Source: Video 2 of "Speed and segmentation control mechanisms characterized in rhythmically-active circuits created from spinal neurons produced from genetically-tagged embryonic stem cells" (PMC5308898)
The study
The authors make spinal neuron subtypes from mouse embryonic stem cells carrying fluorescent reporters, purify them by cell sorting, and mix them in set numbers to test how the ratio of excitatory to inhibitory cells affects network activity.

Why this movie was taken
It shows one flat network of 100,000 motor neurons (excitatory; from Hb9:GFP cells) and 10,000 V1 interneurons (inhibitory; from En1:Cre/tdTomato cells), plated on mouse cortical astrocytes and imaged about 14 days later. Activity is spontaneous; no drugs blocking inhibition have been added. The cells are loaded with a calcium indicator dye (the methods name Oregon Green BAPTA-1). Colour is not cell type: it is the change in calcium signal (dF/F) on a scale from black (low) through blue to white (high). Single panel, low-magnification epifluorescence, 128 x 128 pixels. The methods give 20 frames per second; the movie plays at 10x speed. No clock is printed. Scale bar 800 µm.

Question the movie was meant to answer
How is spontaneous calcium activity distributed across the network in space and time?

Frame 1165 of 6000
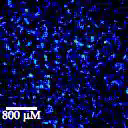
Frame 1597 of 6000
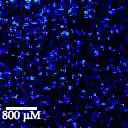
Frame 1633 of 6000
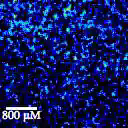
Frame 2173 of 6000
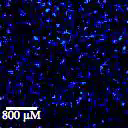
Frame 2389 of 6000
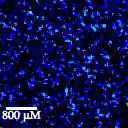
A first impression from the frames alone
The lower centre fires a delayed local echo about 2 to 2.5 s after some widespread bursts. At frame 1027 the lower centre is clearly active, 1.8 s after the massive burst at 991, while the upper half stays near rest. The notes record the same place firing 2 s after the burst at 1141 and 2.5 s after 4981. Frame 3764 shows a small raised group at the bottom margin about 2.6 s after the burst at 3711, and the lower left and lower centre are raised 1 s after 5681. The notes treat this as fast recovery, but the narrow range of delays suggests an echo triggered by the burst rather than a chance event. Possible mechanisms (inference) are rebound after V1 inhibition, delayed asynchronous transmitter release, or a wave returning from tissue outside the field. Many massive bursts have no recorded echo, so it is conditional.

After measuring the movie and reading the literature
Local re-firing is real; fixed echo is unproven
In a dish of spinal neurons one patch at the lower edge fired again about two seconds after 3 of 25 network-wide bursts, but it also fired in much the same shape at other delays, so the movie does not show an echo triggered by the burst and fits a patch that bursts partly on its own.

First, what could not be shown: a preferred delay, a cause, and a regional recovery difference all lack a clear test result. What is seen is local re-firing after 3 of 25 widespread bursts.

This culture of motor neurons with 10% inhibitory V1 cells produced 25 widespread bursts. At frames 1031, 1181 and 5031 the lower centre rises 13-20 SD above resting noise while the top stays close to rest. The signal had returned near baseline beforehand, so this is not a decaying burst. A small rise follows 5681 at about 1 s. The proposed case at 3764 is not visible in neighbouring sampled frames.

The echo reading is not supported. Five of the 8 bottom-centre events come at other delays, 4 to 26 s, the strongest at 6 s. At 3911 the patch even leads a widespread burst. Three of 8 in the 1.5-2.5 s window is P=0.12; a window picked afterwards gives P=0.04, and allowing for that choice P=0.32. The three repeats have the shape of lower-centre events at other delays (r=0.81-0.90 with 5101 and 3911), not of left-side events (-0.10 to 0.21). The simplest account is one semi-independent sub-network that sometimes fires soon after a burst.

I tested whether it recovers faster than its neighbours. Assigning each event to its strongest region suggests so (5 v 8 events, P=0.010), but automated detection by box does not (P=0.13), and 0 of 8 left-border events in the window is itself P=0.26 by chance. This stays a possibility.

Mechanism is open. With inhibition blocked (Video 3) no local lower-centre repeat follows any of 16 bursts; injected events of Video 2 size are mostly detected (26-28 of 29), though display scales may differ. That absence suits rebound, but equally suits the authors' V1-dependent segmentation, and chance gives it with P of about 0.13. Whole-field repeats 2.5-4.5 s apart under the blockers show that early re-firing in general does not need inhibition. A source beyond the lower border is possible.

The paper reports independent regional bursts, and its Figure 6A shows a lower-centre burst about 44 s after the last shared one. It does not mention post-burst timing. Stable local initiation zones are known in cortical cultures (PMC6554329). This is an ordinary instance of the paper's segmentation. Absolute delays may be 1.5-1.9 s if the figure's time bar is right (uncertain match).

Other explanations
1. Burst-triggered echo with a preferred 2-2.5 s delay, any mechanism: about 15%. For: 3 repeats, bottom-weighted, P=0.04 post hoc; rule-assigned lag difference P=0.010. Against: P=0.12 in the wider window, scan P=0.32, all-time P=0.45, 22 of 25 bursts have none at that delay.
2. Rebound from V1 inhibition (part of 1): about 5%. For: no local repeat in Video 3 with inhibition blocked, as rebound predicts; but 0 of 16 is P of about 0.13 by chance, and the authors' segmentation predicts the same. Against: whole-field repeats occur 2.5-4.5 s apart under the blockers (4 of 15 intervals), so inhibition is not needed for early re-firing in general. The local event remains untested.
3. Delayed asynchronous release or residual excitation (part of 1): about 5%. Untested. Signal returns near rest first, which does not exclude it.
4. Wave returning from outside the field (part of 1): about 5%. For: 1031, 1181 and 3911 are strong at the bottom border. Against: 3911 starts there 10 s after any burst, so a source at or past the border suffices. 0.5 s sampling cannot resolve propagation.
5. Faster recovery of the lower centre than elsewhere, on top of independence (a refinement of the best explanation): about 30%. For: rule-assigned P=0.010. Against: automated P=0.13, Fisher P=0.20.
6. Display or decay artefact: <2%; 13-20 SD, regional, preceded by return to rest.
Rivals 2-4 lie within 1 and 5 lies within the best explanation, so figures do not add up to 100.

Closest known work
Nearest: PMC5308898 (opened; the source): same network, independent regional bursts including a lower-centre one. Left as new: only the timing of 3 repeats after widespread bursts.
PMC6554329 (opened, passages): cultured cortical networks have a few stable burst initiation zones, attributed to network inhomogeneity with repeat firing limited by local synaptic depletion; bursts arise anew and not from continuing reverberation. Same idea of a local zone with its own recovery; differs in cell type, method, and in events that spread over the network.
PMC5549760 (opened, passages): local recurrent communities start network bursts; no post-burst delay in the passages read.
PMC11589196 (opened, passages): fragmented bursts explained by synaptic depression, supported by asynchronous release, NMDA currents or facilitation; human iPSC networks, fragments within a burst, no spatial repeat in the passages read.
PMC4446271 (opened, passages): evoked reverberation of 2-5 s in small hippocampal networks, then a long refractory period; not a local repeat.
PMC7198714 (opened, search hits only): spinal slice culture bursting; the hits did not address local after-bursts.

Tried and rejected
Fixed-delay echo: unsupported (P=0.12, scan P=0.32; P=0.45). Faster lower-centre recovery as a firm claim: hand-assigned events gave P about 0.01-0.02 but automated detection gave P=0.13 (0.16 with a stricter burst threshold) and Fisher P=0.20, so demoted. Residual decay: rejected (return to rest first). Echo only after bursts that spared the lower centre: not consistent; they followed strong (991, 0.79), middling (4981, 0.65) and weak (1141, 0.43) lower-centre participation. Frame 3764: no signal at neighbouring sampled frames. First spatial correlation was contaminated by scale-bar bleed; repeated with masked smoothing. Limits: every 10th frame only, so brief weak repeats can be missed; display saturates in bursts; one culture.

